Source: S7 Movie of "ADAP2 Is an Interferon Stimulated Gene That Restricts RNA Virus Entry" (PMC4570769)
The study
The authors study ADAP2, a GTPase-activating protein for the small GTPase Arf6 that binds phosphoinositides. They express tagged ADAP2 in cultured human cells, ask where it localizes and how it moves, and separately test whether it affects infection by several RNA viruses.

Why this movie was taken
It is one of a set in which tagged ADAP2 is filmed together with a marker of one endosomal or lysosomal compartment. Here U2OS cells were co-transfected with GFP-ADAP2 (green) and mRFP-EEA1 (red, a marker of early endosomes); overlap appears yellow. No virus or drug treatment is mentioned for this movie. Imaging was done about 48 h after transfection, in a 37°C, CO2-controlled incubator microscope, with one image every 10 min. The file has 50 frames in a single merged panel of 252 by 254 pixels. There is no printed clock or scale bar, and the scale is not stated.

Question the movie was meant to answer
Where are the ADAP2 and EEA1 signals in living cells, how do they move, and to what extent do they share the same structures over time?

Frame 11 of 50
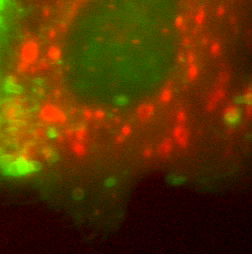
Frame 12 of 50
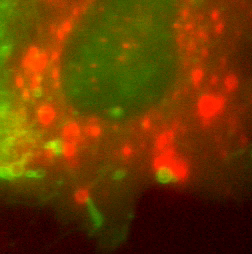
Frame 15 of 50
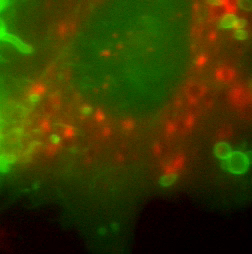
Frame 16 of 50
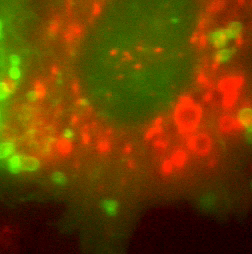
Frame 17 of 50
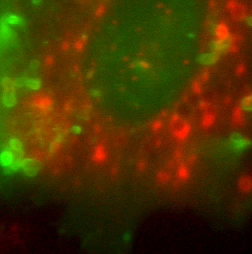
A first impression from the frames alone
Rare vesicles carry EEA1 and ADAP2 around the same rim, perhaps a short-lived stage in maturation. In these two frames both markers follow the same hollow outline, which a docked punctum does not explain well. In frame 9 the ring lies away from crowding, with EEA1 strong and ADAP2 faint. In frame 24 both are strong. Neither ring is recognizable at the next time point, while nearly all other large ADAP2 rings lack an EEA1 rim. Macropinosomes elsewhere can carry EEA1 briefly before maturing, so a stage shorter than the sampling interval would look like this. That it is a stage, and its direction, are inference.

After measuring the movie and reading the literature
One clear vesicle carries both ADAP2 and EEA1
In one filmed cell, 1 of 115 ADAP2-outlined vesicle sightings clearly carried the early-endosome marker EEA1 around the same rim; a second reported example did not hold up, and the 10-minute frames cannot show whether this is a brief stage.

The stage claim fails first: nothing in this movie tests it. Tracking faster than 10 min, z-stacks and a third marker are missing, and the disappearance of the two rings means little because almost every ADAP2 ring is lost between frames (7 of 110 peripheral rings have any ring within 10 px in the next frame).

ADAP2 marks large hollow vesicles that the source paper describes as macropinosomes excluded from EEA1 and later associated with LAMP1. The first reader named two exceptions. One of two holds.

Frame 9 holds. Near the concave cell edge, away from crowding, both markers form a closed ring at radius 6 px, with separate fits within 1 px. The ADAP2 rim is faint, 9 levels, but random places in that cytoplasm never exceeded 3.7. Colour leakage is unlikely: the brighter attached EEA1 spot has no green ring, EEA1-only rings have dark green lumens, and simulated chroma subsampling makes no ring. Against it, individual sectors differ by up to 2 px, the strict test passes it only just, and there is no depth information.

Frame 24 does not hold as stated. A hollow red outline exists, but ADAP2 lies outside it in all 8 sectors, among saturated neighbours. A nested or stacked vesicle is more likely.

Such rings are rare. Of 115 ADAP2 ring detections 3 pass the strict test (0 of 460 offsets; 2 of 920), one unconvincing by eye, so one is clear. The same test finds LAMP1 on 12 of 27 ADAP2 rings and Rab7 on 0 to 1 of 106. A looser test passes 13 of 115 against 7 of 920 offsets. Eleven of these have red contrast only 6-18% of green against the outside, mostly late; weak spill and true faint EEA1 both remain possible, so a sharp rarity figure should not be quoted.

Seen: one pair of coincident outlines in one cell. Inferred: one membrane, probably a macropinosome carrying EEA1 or an ADAP2 vesicle fusing with an EEA1 endosome. This would be ordinary: EEA1 haloes identify macropinosomes in HEK293 (PMC2576169) and EEA1 precedes LAMP1 in HeLa, although A431 macropinosomes seldom fuse with early endosomes. New is only one exception to 'excluded' for ADAP2. Fig 5E covers about frames 10-17, by eye, and prints neither example; Fig 7 shows EEA1 without ADAP2.

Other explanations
1. Stacked, nested or touching separate vesicles. Frame 9 about 20% (offset controls 0/460 strict, 2/920 extended, but docking is not random). Frame 24 about 60%: red lies inside green in 8 of 8 sectors. 
2. Bleed-through or codec leakage. Frame 9 <5%. Frame 24 about 10%: saturated ADAP2 clusters in frames 25-26 have no red rings, slope of red on green -0.04. Not excluded for the 11 weak late hits. 
3. A fusion hybrid between an EEA1 endosome and an ADAP2 vesicle, or a stable rare subtype. About 30%; the bright EEA1 spot attached in frame 9 fits fusion or docking. Cannot be separated from a stage. 
4. Swollen endosome from mRFP-EEA1 overexpression that picked up a little GFP-ADAP2. About 15%; large EEA1-only rings occur in frames 16 and 47. 
5. Cytosolic GFP pushed aside by a lumen. Rejected for frame 9: its green core is not darker than the surroundings, unlike the EEA1-only rings.
Rivals 3 and 4 are sub-readings of a real shared rim, so percentages overlap.

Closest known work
Nearest: PMC2576169 (opened, passages): macropinosomes in EGF-treated HEK293 cells are recognised by an EEA1 halo on >1 um vesicles, with SNX5. Same: hollow EEA1 rim on a macropinosome. Different: SNX5, not ADAP2; other cell type. What is left as new: one ADAP2 vesicle with such a rim. 
PMC4570769 (opened, passages, figures): source; says excluded, does not mention the exception. 
PMC4973667 (opened, passages): HeLa virus-containing macropinosomes, EEA1 peak 8% at 15 min, LAMP1 later; same order as proposed, no ADAP2. 
PMC8325962 (opened, passages): new macropinosomes acquire Rab5 and PtdIns3P; no ADAP2. 
PMC514490 (opened, passages): A431 macropinosomes seldom fuse with early endosomes, and enlarged Rab5 structures lack EEA1; speaks against generality. 
PMC2726762 (abstract only): Rab21 transient on macropinosomes. 
PMC12347555 (opened, passages): ADAP2 in cardiomyocytes; no EEA1 passage found.

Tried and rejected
First strict ring detector missed frame 24; loosened until it found both reported rings, so its threshold is not independent of them. Frame 46 hit: no convincing red ring by eye. Frame 11 ring (x78 y194): red is a small spot or very faint ring. Yellow rings in frames 16, 21, 23, 31, 33: red puncta or haze beside or under ADAP2 vesicles. Bright ADAP2 vesicles near the notch in frame 10: no red rim, identity with the frame 9 ring cannot be shown. Spill test over all 115 rings: rim-core contrast of red and green weakly correlated (rho 0.20, p 0.04), rim-outside not (rho -0.02); the looser hits do not have significantly higher green contrast (p 0.18) but come later (median frame 41 against 30): spill neither shown nor excluded for them.

